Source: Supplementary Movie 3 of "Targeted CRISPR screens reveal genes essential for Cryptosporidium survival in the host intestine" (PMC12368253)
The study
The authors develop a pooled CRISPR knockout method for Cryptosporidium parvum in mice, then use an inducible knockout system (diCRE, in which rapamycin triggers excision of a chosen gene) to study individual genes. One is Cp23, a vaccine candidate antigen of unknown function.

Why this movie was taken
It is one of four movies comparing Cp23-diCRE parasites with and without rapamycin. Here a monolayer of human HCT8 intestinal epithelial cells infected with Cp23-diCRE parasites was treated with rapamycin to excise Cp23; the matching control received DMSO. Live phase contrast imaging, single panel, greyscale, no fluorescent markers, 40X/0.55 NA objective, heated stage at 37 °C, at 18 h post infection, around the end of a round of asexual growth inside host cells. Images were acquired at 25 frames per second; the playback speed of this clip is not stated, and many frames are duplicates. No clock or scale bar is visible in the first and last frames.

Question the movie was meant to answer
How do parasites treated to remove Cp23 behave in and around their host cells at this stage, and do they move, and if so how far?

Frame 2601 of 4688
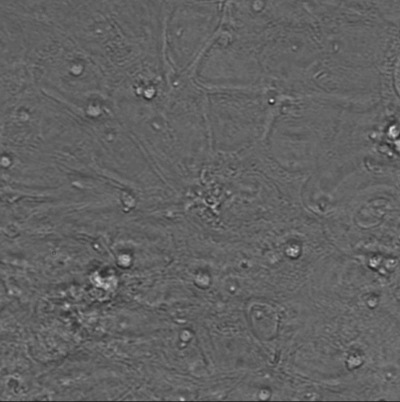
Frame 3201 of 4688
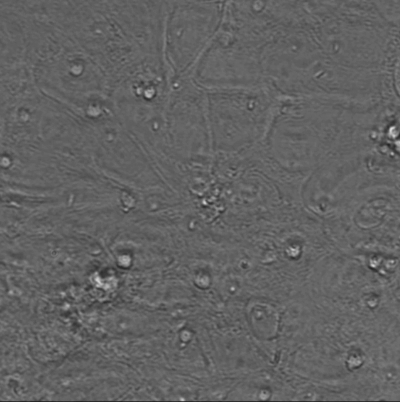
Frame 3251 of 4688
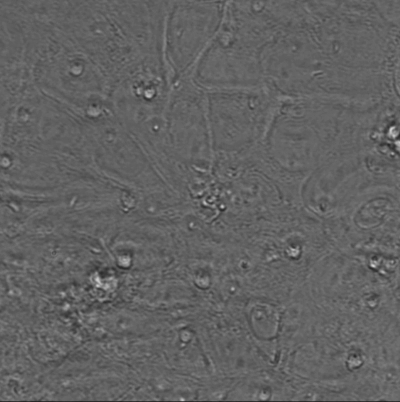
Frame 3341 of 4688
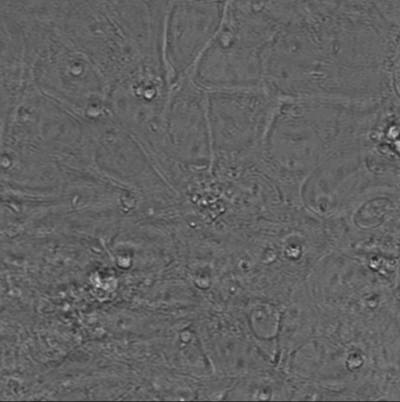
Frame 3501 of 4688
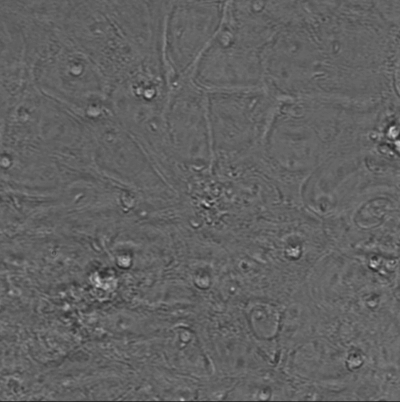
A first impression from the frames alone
The one gliding cell may be a loose visitor that docked on the cluster, not a late-released sibling. Frames: a loose cell starts above the meront. It appears to pass down the cluster's flank (2407-2541), sit at its lower margin (about 2809-3501), and merge with that edge by 3571. About 100 frames later the slender glider lets go from nearly the same place (thin oblique rod at 3745). Inference: they may be the same cell. That would change the reading from a brood member gliding long after egress to an older free merozoite that stuck, then activated. It would also leave this brood with no clear glide at all. The identity link is weakest at 2601-2809 and 3571-3673, where the cell touches other members.

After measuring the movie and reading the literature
The drifting visitor is not the docked cell
A loose parasite drifting past an opened parasite cluster and the parasite later sitting at that cluster's edge are seen side by side in 31 of 31 images, so they are two cells, and the one tracked glider left from the cluster's side, though exactly which cell it was cannot be settled.

The proposal was that the only clear glider in this rapamycin-treated culture was an older free merozoite that drifted in, stuck to the opened cluster's lower edge and later activated. What could not be tested comes first: without labels, no cell's birth can be proven. The glider cannot be followed back through the overlap at 3529-3569 (0 of 12 backward tracks reach the docked cell), and the visitor becomes too faint to follow with certainty after 2865.

The central link of the proposal is testable, and it fails. Nearly every distinct image is available and the field is stable. A loose cell, V, present before the meront opens, drifts down the left flank to (188,192) at frame 2545. Just then another body arches out of the cluster margin about 13 px below it. From 2553 to 2865 both are seen in 31 of 31 distinct images, each above background, with a dark gap between them in 31 of 31 and never closer than 11.7 px. All 12 tracker settings keep them apart. The lower one, M, is the cell that hovers at the margin until 3505. A third loose cell is separate too.

M then really does rejoin the cluster: it hooks in at 3521-3529 and its dock is empty by 3545. So the described docking exists, but it is a return of a cell that came from the cluster edge, not an arrival of the visitor. That M belongs to the brood is inferred from where it emerged.

The glider first stands alone at (189,203) at 3577 and leaves from the left flank at 3713-3745, about 20 px from M's dock. It travels about 56 px net, mostly 3-12 px per image, against a median of 1 px for drifting cells. Signal moved from M's dock into the lower clump and then dropped when the glider appeared, which fits M being the glider, but image changes in the same frames weaken this. Another brood member is about as likely. An upper-left body is followed through 3393-3729 in 9 of 9 settings both ways, so it is not the glider; it is probably V (6 of 9 backward tracks, 0 of 9 forward).

The paper counts gliders per meront and distances; I found no identity analysis in the parts read. The nearest opened study states the same general limit on mapping merozoite origin. Other movies showed 0 of 3 such visitors, in montages only. The result is one corrected identity in one event; why the cells move, and whether Cp23 matters here, is untested.

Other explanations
1) V docks = M = glider (about 3%). Against: V and M coexist in 31 of 31 images.
2) V, not M, is the glider (about 15%). For: V is faint after 2865; 9 of 9 forward tracks lose it into the cluster; the upper-left rod fades as the dot appears at 3577. Against: from the upper-left rod it needs about 17 px in one image, while an oblique rod at 3569 is about 3 px away; the upper-left body is followed 3393-3729 in 9 of 9 settings both ways and a body is there until 4161 (values at 3441, 3505 and 3569, 13.6, 16.9 and 16.3, are under that null's 95th percentile of 17.3).
3) M re-docked and then glided (about 42%). For: M's dock signal falls as the lower clump rises from 11 to 38 and then falls to 23 when the dot appears; two bodies before and after the overlap. Against: no glider track reaches M (0 of 12); the image changes in these frames could alter the intensities.
4) Another brood member is the glider (about 40%). For: same overlap. Against: the nearby arc is still separate at 3569-3577.
5) Artefact: drift at most 0.4 px, fixed spot still. Rejected for V/M; not fully excluded as a cause of intensity changes at 3505-3577.

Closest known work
Nearest opened: PMC9015140 (passages), C. parvum life-cycle live imaging. Same: it says the origin or fate of all parasites cannot be unambiguously mapped, as merozoites leave the field and simultaneous egress obscures origin. Differs: nuclear reporters over hours; no docking or return found in passages read. Left as new: only the V/M separation in this one movie and a possible out-and-back excursion by one cell.
PMC12368253 (source; opened in passages): same movie, counts gliders; no identity analysis found.
PMC6030552 (opened by a three-word search with no match; abstract): Plasmodium actinomyosin needed for invasion, not egress; different organism and question.
PMC3323635 (abstract only): Babesia merozoite gliding; different organism.

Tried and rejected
Fixed-spot control in a check was seeded at wrong coordinates and discarded; the repeat in a check is valid. V forward beyond 2865 fails. Forward ridge track of the glider lagged behind, so its path is hand seeded. Backward glider track before 3569 rejected as background-level texture. L as source of M rejected. V touches a brood filament at 1001-1249, so V could have swapped identity there; this does not affect the V/M separation. No micrometre or second values: scale and playback speed are not established.

